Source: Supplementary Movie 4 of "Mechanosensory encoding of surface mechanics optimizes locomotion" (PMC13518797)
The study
The authors ask what the gentle-touch receptor neurons of the worm body wall sense, and how they relate to proprioceptive neurons and crawling, using calcium imaging, mutants, force measurements and simulations.

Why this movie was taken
A control (not mec-4 mutant) young adult is held in a microfluidic trap and given three consecutive pressure stimuli through the leftmost actuator, anterior to the PVM cell body. Protocol: 10 or 20 s baseline, 2 s 'buzz' stimuli, 20 s between stimuli. A panneuronal GCaMP6s reporter (brighter when calcium rises) is imaged in PDE, PVM, PVD and SDQ, which were identified with NeuroPAL colour landmarks. Posterior is to the right. Widefield fluorescence, 40x, 10 frames per second; printed clock (apparently min:s) 00:00 to 01:19. The colour code is not stated: magenta may be a calcium-insensitive red reference, or a display of the calcium signal. Which spot is which neuron is not labelled. The scale bar length is not given.

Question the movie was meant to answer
Does calcium in each of these neurons change with the mechanical stimuli, and if so when?

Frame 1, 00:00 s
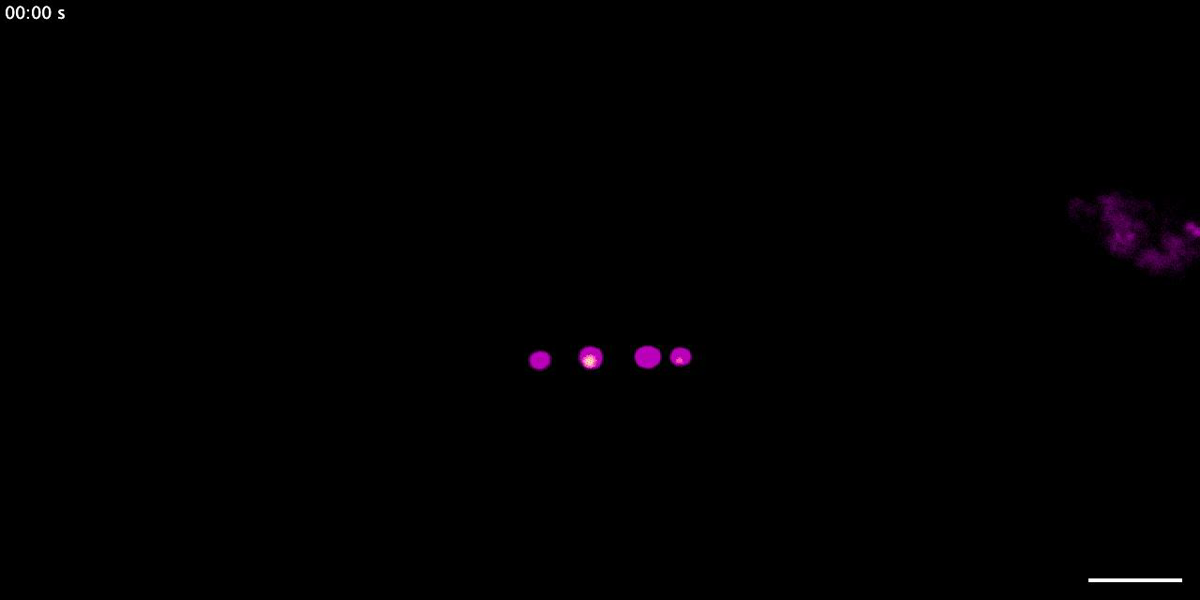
Four sensory and interneuron cell bodies in the worm's posterior body wall are presumably at rest, since the clock reads zero and the protocol gives 10 or 20 s of baseline before the first press. They form a short anteroposterior row and should be PVM, SDQ, PDE and PVD, although I cannot say which is which here. From other work, PVM is a gentle-touch receptor whose process runs anteriorly from the soma; cuticle strain opens MEC-4-containing channels along it, and depolarisation then brings calcium in. PVD's branched dendrites sense harsh touch and body posture, PDE is a ciliated dopaminergic mechanosensor, and SDQ is usually classed as an interneuron.

Pressing anterior to the PVM soma should therefore strain its process, and GCaMP6s will show whether calcium rises there alone or also in its neighbours. Signal is already unequal: the second cell from the anterior has a bright focus, the fourth a weaker one, and the others look uniform. That may reflect resting calcium, but reporter expression, focus or display scaling could do the same, so each cell must be judged against its own baseline. The diffuse patch farther posterior is probably autofluorescent gut or out-of-focus tissue.

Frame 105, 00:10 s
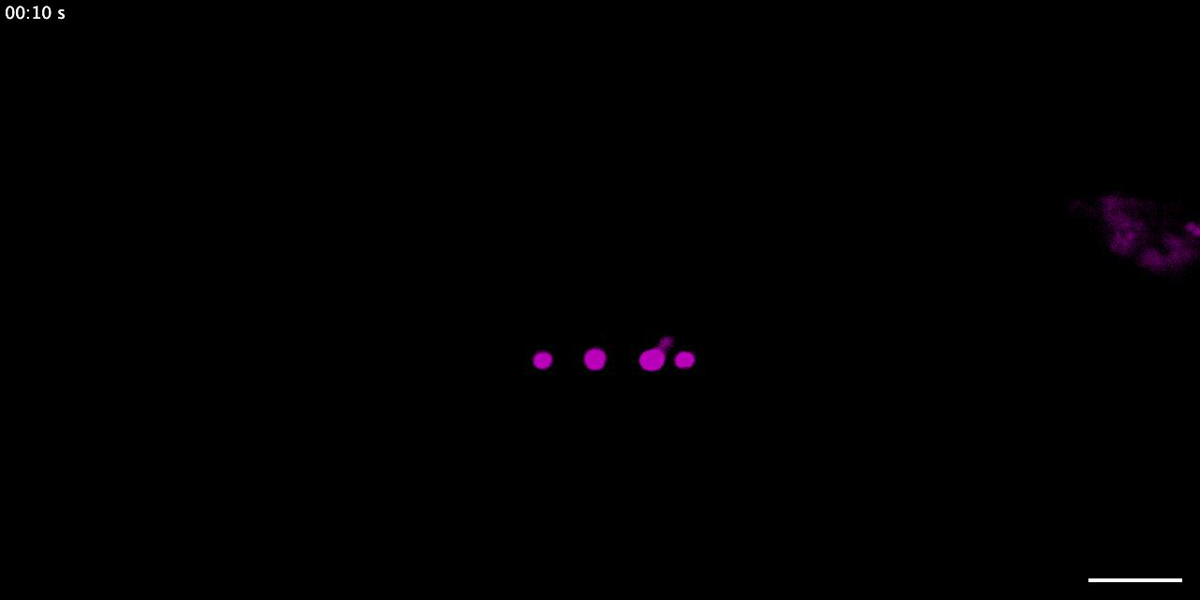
The second and fourth neurons lose their excess signal within the first second, and all four cells then hold steady until just after 10 s, the baseline against which the presses can be judged. So rapid a loss makes a fixed difference in reporter expression unlikely. Calcium falling after trapping is possible, but two cells fading together as imaging starts could equally reflect the onset of excitation light or early bleaching, so it is weak evidence for activity.

At 10 s the body wall probably begins to move under the first press, which fits the 10 s version of the baseline. The third neuron's outline distorts and a faint second image appears on its posterior side and to one side, most likely the soma caught moving within a single exposure rather than a neurite. None of the four somata brightens. A calcium rise is not expected yet, because GCaMP6s lags the press.

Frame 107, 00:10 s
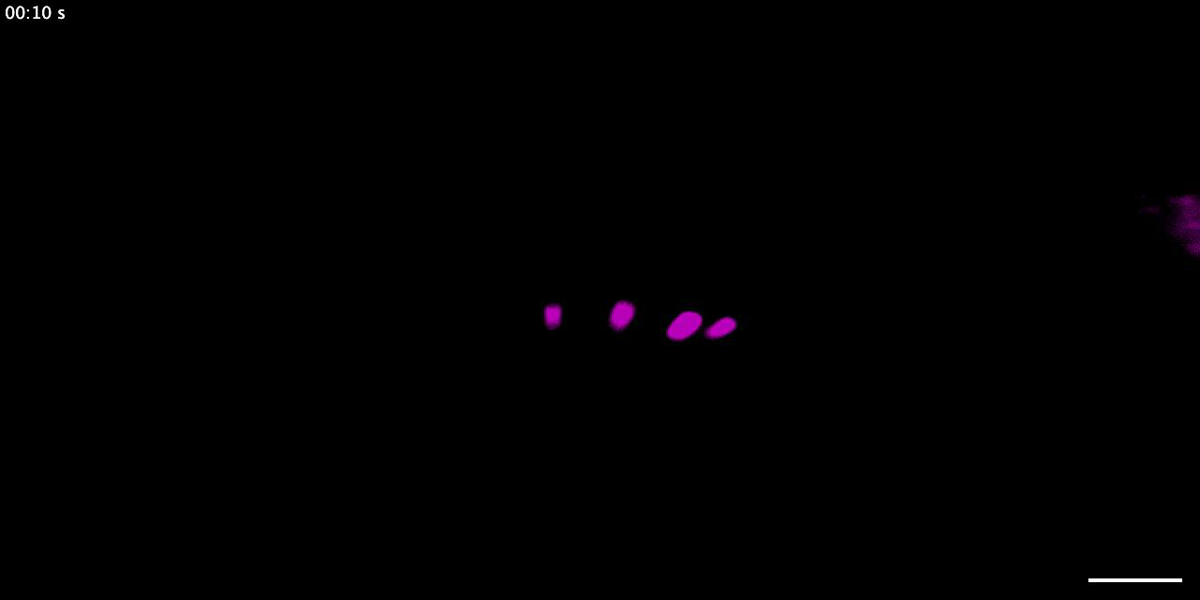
The first press has now clearly arrived: within the same clock second, the body wall carries all four neurons posteriorly and to one side. They do not move as a rigid row. The first cell shifts least along the body axis and each cell behind it shifts more, so the row lengthens by roughly a fifth, most strongly between the first and second cells (about a third); the presumed gut patch also slides backward. Squeezing a fluid-filled body in front of these cells probably drives tissue posteriorly and stretches the body wall, with most strain near the actuator.

The somata also look elongated, each roughly along its own direction of travel: the first across the body axis, the third and fourth obliquely. This is what a soma vibrating with the 'buzz' would look like when averaged over an exposure, so it is probably motion blur more than squeezing of the cells. Strain in the tissue could still open MEC-4 channels in PVM's process, but no soma brightens yet, so a calcium response is not evident. The third neuron's faint extension has gone, as expected if it was motion.

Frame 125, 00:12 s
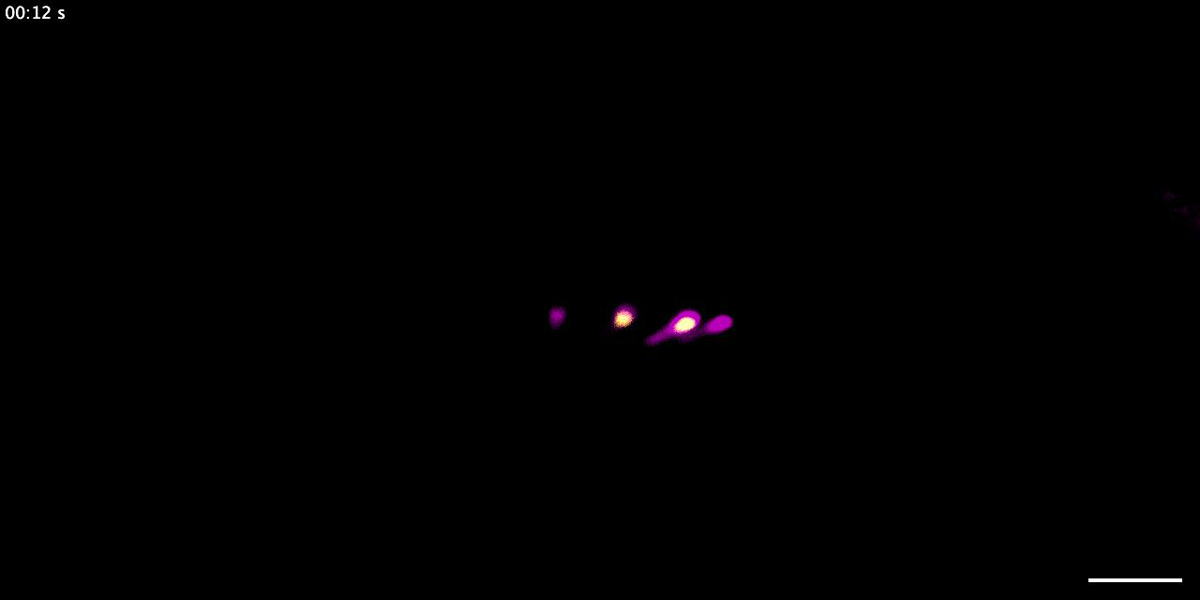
The second and third neurons now respond to the first press with what looks like calcium entry. Both begin to brighten inside the soma at about 11 s, the third about 0.2 s ahead, and reach high signal by 12 s. The somata barely move during this rise, and it becomes visible only about half a second after the initial displacement, a delay that fits channel opening, depolarisation and GCaMP6s reporting. The fourth soma, displaced alongside the third, does not brighten and the first dims, so being moved is not enough to raise calcium. A uniform focus shift is also unlikely, though focus probably explains the first cell's dimming.

If these are the four named neurons, at least one responder is not PVM, so strain or synaptic input must reach beyond the classic touch receptor. Both routes are known: PVD and PDE carry mechanoreceptor currents of their own, and PDE receives excitatory synapses from PVM (PMC4281349).

About 2 s after the jolt, a tail appears abruptly on the third cell's anterior side. It is most likely the soma smeared as the tissue starts to recoil, rather than a neurite or spreading calcium.

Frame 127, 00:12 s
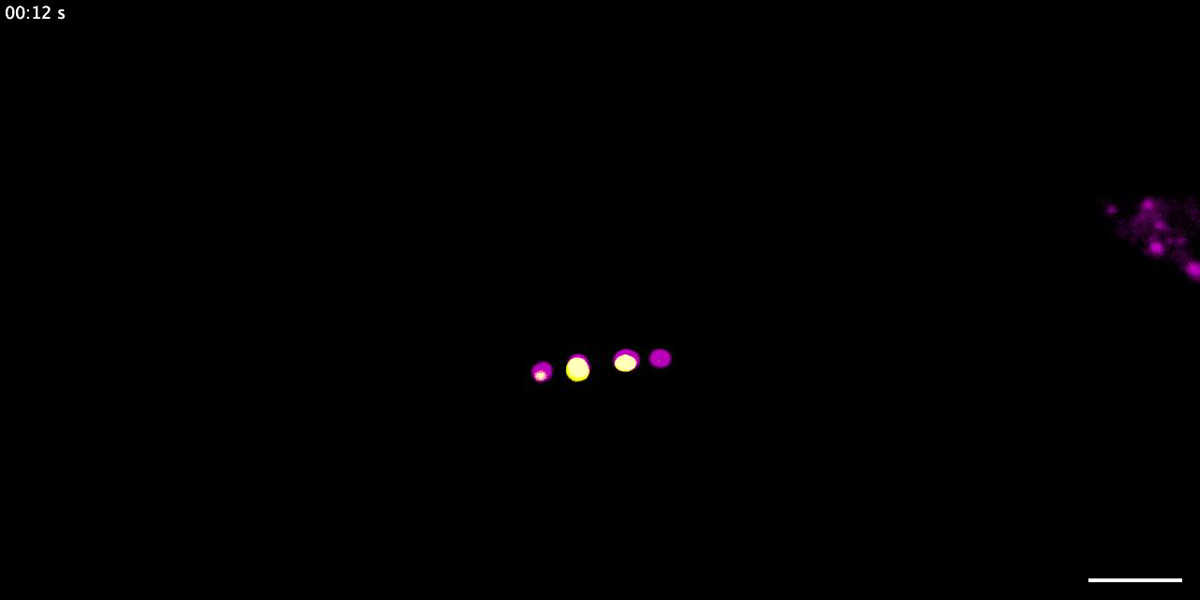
The press has ended and the body wall springs back elastically, while calcium stays high in the second and third neurons. All four somata round up and the row shortens by about a quarter, to roughly a sixth less than its length before the press, so the recoil overshoots. Nearly all of the shortening comes from the gaps between the first three cells, while the third and fourth roughly keep their spacing, so strain was probably concentrated nearer the actuator. The third cell's tail vanishes once movement stops.

Better focus after release must add some brightness, but the second and third neurons now far exceed their own baseline with a comparably sharp soma, which supports real calcium entry outlasting the force, plus slow GCaMP6s decay. The first neuron now shows a small bright focus absent just before the press, probably a weaker response hidden by defocus. The fourth stays unresponsive. The bright signal is offset from the somata, suggesting a separate reference channel.

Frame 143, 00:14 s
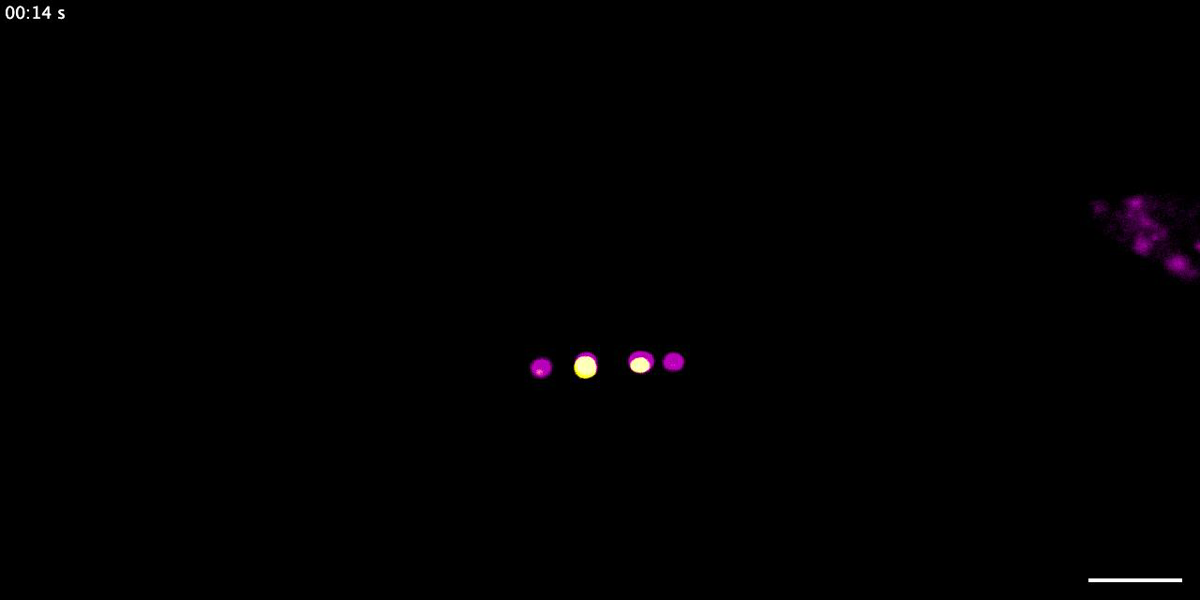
Calcium begins to fall in the responding neurons while the body wall recovers from the press. The first neuron loses most of its small focus over these 2 s, although its soma keeps its outline and barely moves, which supports a brief, weak calcium rise rather than brightness gained only by refocusing. In the third neuron the bright area shrinks modestly, while the second shrinks least and stays strongest. Pumps and exchangers are probably clearing calcium, with slow GCaMP6s unbinding and display saturation hiding early decline in the brightest cells. The fourth still shows no response.

The row lengthens again by about a tenth, quickly until about 13 s and then slowly, mostly through the gaps between the first three neurons. It is still about 7% shorter than before the press, so the overshoot at release is only partly recovered. Viscoelastic relaxation could explain that, as could a local muscle contraction. No calcium rise accompanies this re-lengthening, so slow strain of this size is apparently not enough to trigger another response.

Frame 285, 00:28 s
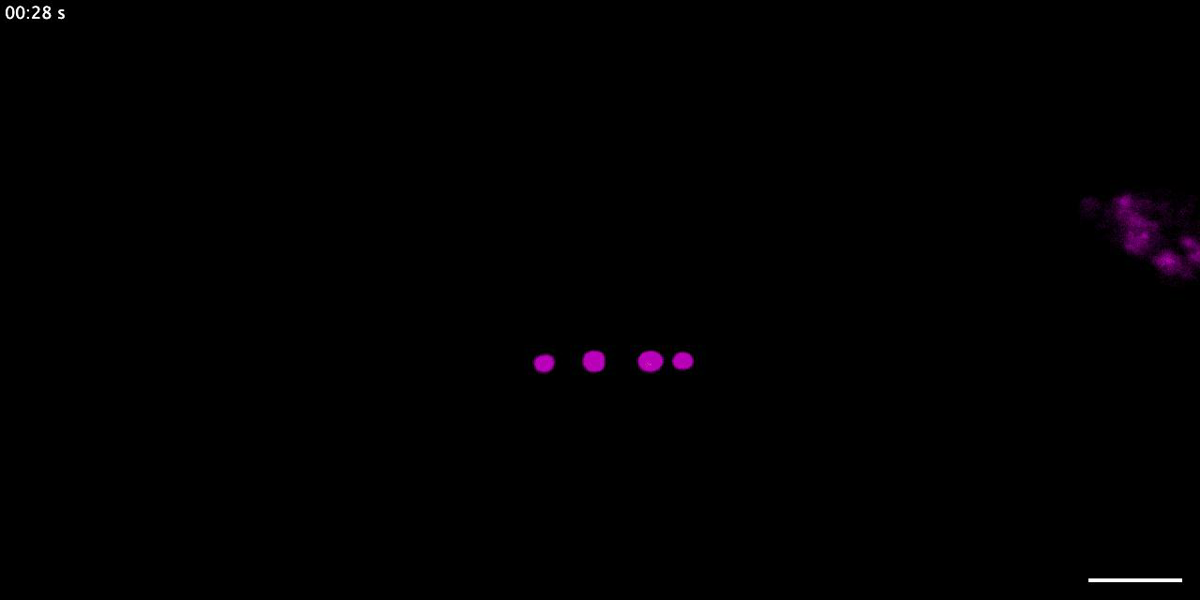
The second and third neurons clear their calcium over about 14 to 15 s, with no visible second response. Their bright areas shrink steadily. The second has lost its excess by about 26.5 s, while the third keeps faint specks until about 28 s; the first neuron was already clear by 15 s. The somata stay in view throughout, so this return to baseline supports a reversible calcium rise. In other neurons GCaMP6s usually decays within a few seconds, so calcium itself probably stayed high, through continued entry, release from stores or slow extrusion.

The movie prints "pressure on" from 20 to 22 s, yet the row does not jolt and no cell brightens. The tissue did undergo a 2 s jolt and release from about 10.4 s. The label therefore fits the 20 s version of the baseline and the tissue fits the 10 s version, so the label is probably mistimed; a press too weakly coupled to move or excite these cells is the less likely alternative. The row lengthens only about 5%, mostly before 21 s, consistent with slow relaxation, and ends about 2% shorter than before the press.

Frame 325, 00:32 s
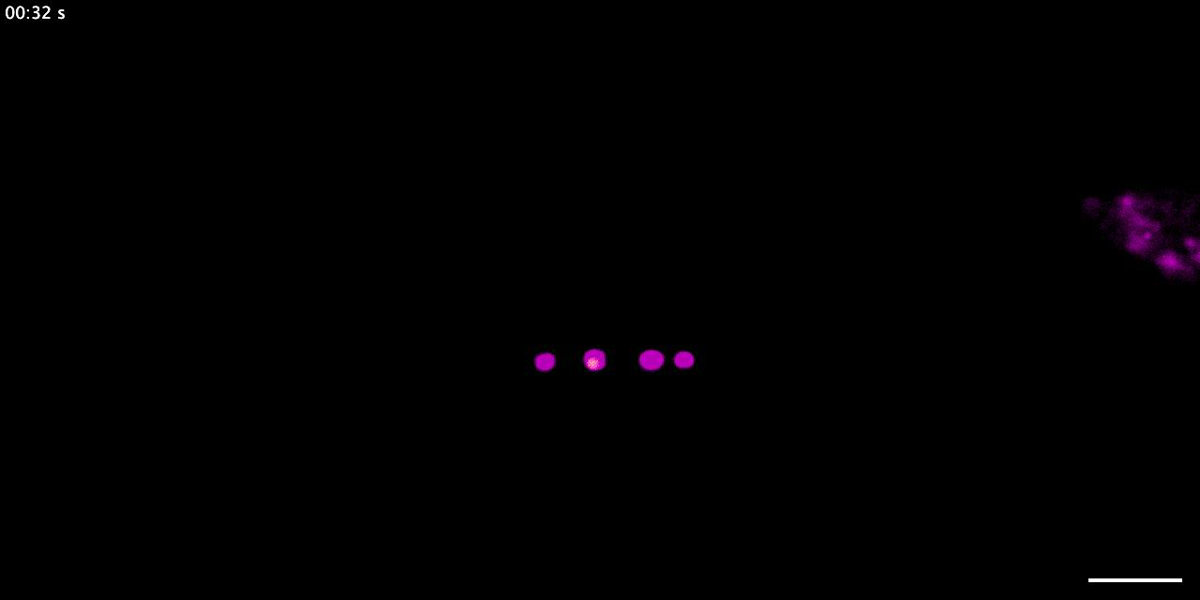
The second neuron switches its calcium signal on again, this time alone. It is quiet until almost 31 s, gains a bright focus within the soma that peaks near 31.6 s, and is already fading slightly at 32 s. The third neuron, which led the earlier response, stays at baseline with the first and fourth. Since its neighbours keep their brightness and shape, a general focus or illumination change is unlikely.

The body wall is not quite still. From about 29 s the first cell edges posteriorly and back, briefly closing the first gap by about 2%, and then the whole row slides posteriorly by about a tenth of a soma diameter, starting just before the second neuron brightens. There is no jolt like that at 10 s and no pressure label. This looks like a small movement by the worm itself, so the rise may be proprioceptive, or a motor-related synaptic input may drive both. Spontaneous activity that merely coincides with it remains possible. Counting 22 s from the first press, the next is due near 32 s, so this rise comes too early to be its result.

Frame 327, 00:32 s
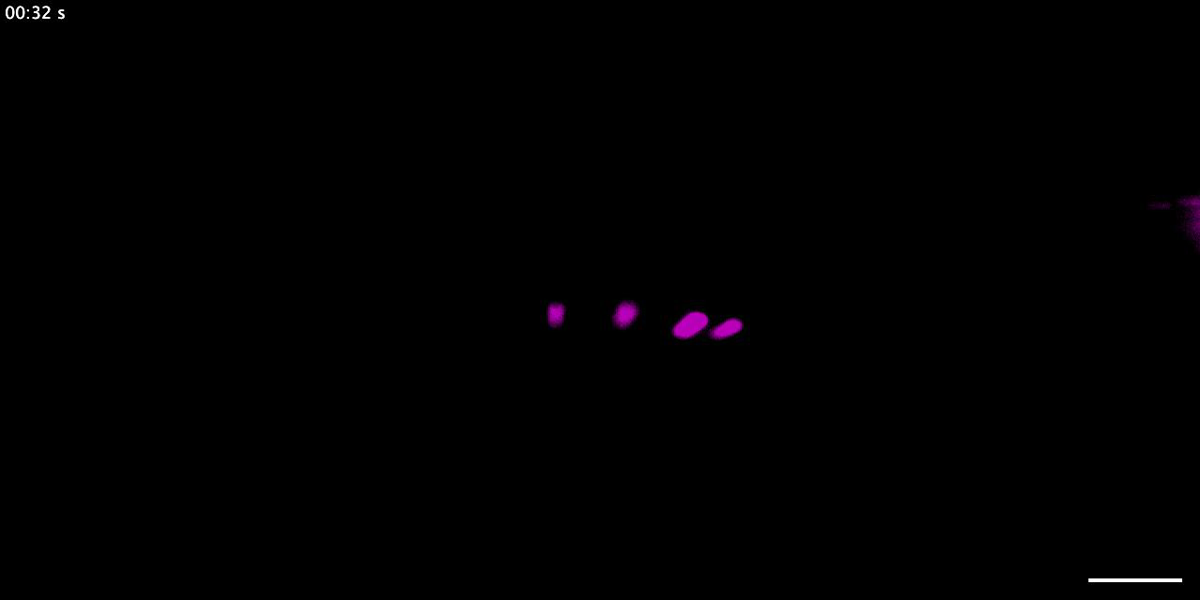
The second press has now probably arrived, straining the body wall almost exactly as at 10 s. All four neurons move posteriorly and sideways within the same clock second. Axial shift grows from the first cell to the fourth, while sideways shift is largest in the first two, so the row tilts and lengthens by nearly a quarter. The gap between the first and second cells widens most, by about 40%, again placing the greatest strain near the actuator. The 22 s interval matches a 2 s press plus a 20 s gap, which strengthens 10 s as the first press and the printed label as mistimed.

The second neuron's calcium focus therefore preceded this press, favouring self-generated or synaptic activity. Its abrupt disappearance is far faster than the earlier clearance, and the first two somata blur, so defocus probably hides calcium that is still raised. The third and fourth somata keep their brightness, though drawn out by the vibration, and show no calcium signal, so no new response is evident yet.

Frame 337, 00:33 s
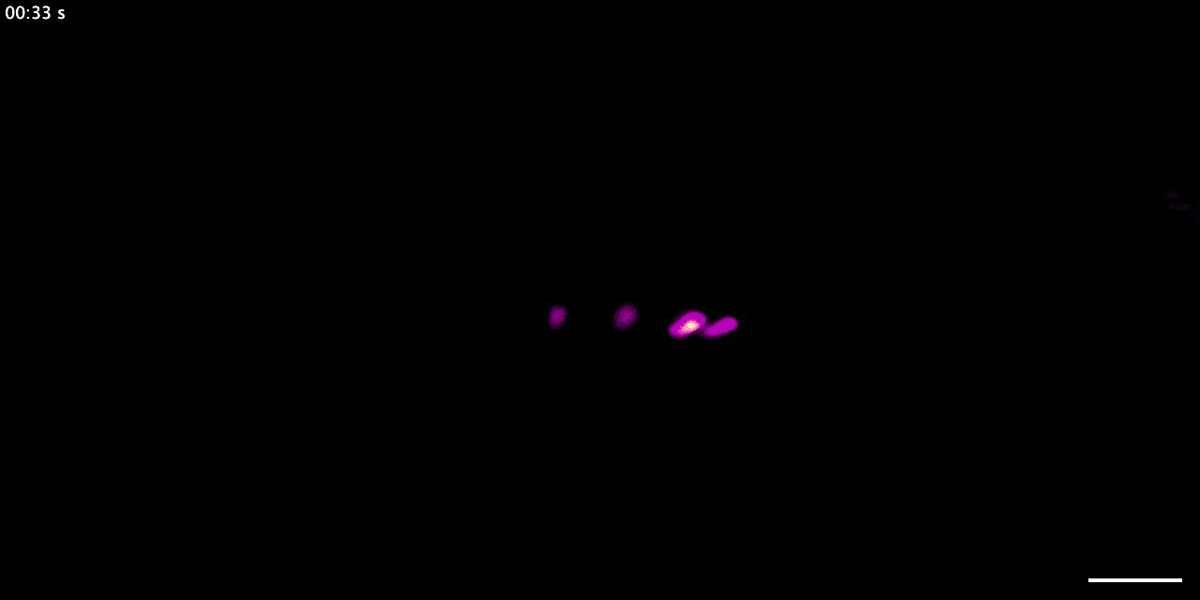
The third neuron takes in calcium again during the second press. Its bright focus appears within roughly half a second and grows steadily through 33 s, while the soma keeps the same drawn-out outline and creeps anteriorly by only a fraction of its width. It was quiet before both presses and rose shortly after each, so it is the best candidate so far for a mechanically driven cell, by its own channels or by fast synaptic input from a touch receptor. Its identity remains unknown.

The fourth neuron lies beside it, undergoes almost the same displacement and vibration and keeps its brightness in the reference signal without any calcium signal, so the difference is probably in the cells rather than in the local movement. The first two neurons keep dimming, as does the presumed gut patch, which fits tissue leaving focus under sustained load. The second neuron's calcium therefore cannot be judged, though it brightened at this stage of the first press. No broad recoil is visible, so the press is still on.

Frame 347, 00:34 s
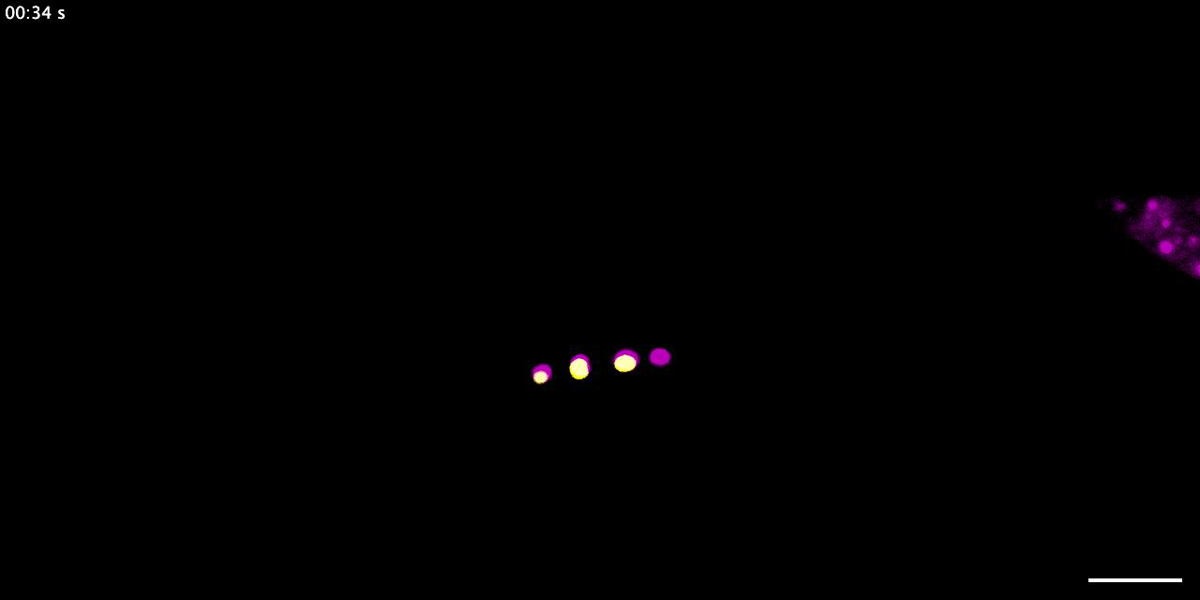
The second press ends and the body wall recoils elastically, revealing raised calcium in the first, second and third neurons. Within about a tenth of a second the somata round up, move anteriorly and sideways, and the row shortens by about a quarter. The gap between the first two cells shrinks by over 40%, while the third and fourth keep their spacing, repeating the first release. The roughly 2 s from jolt to recoil matches the protocol's press.

The first two neurons brighten too abruptly for GCaMP6s to be reporting new calcium entry at release, so their signal was probably building unseen out of focus. The first was quiet before both presses yet has a bright focus after each, making it a second candidate for a mechanically driven cell. The second exceeds its pre-press focus, so the press probably added to its ongoing activity, though saturation and refocusing limit that comparison. The fourth is sharp and again silent, so recoil alone does not create the bright signal.

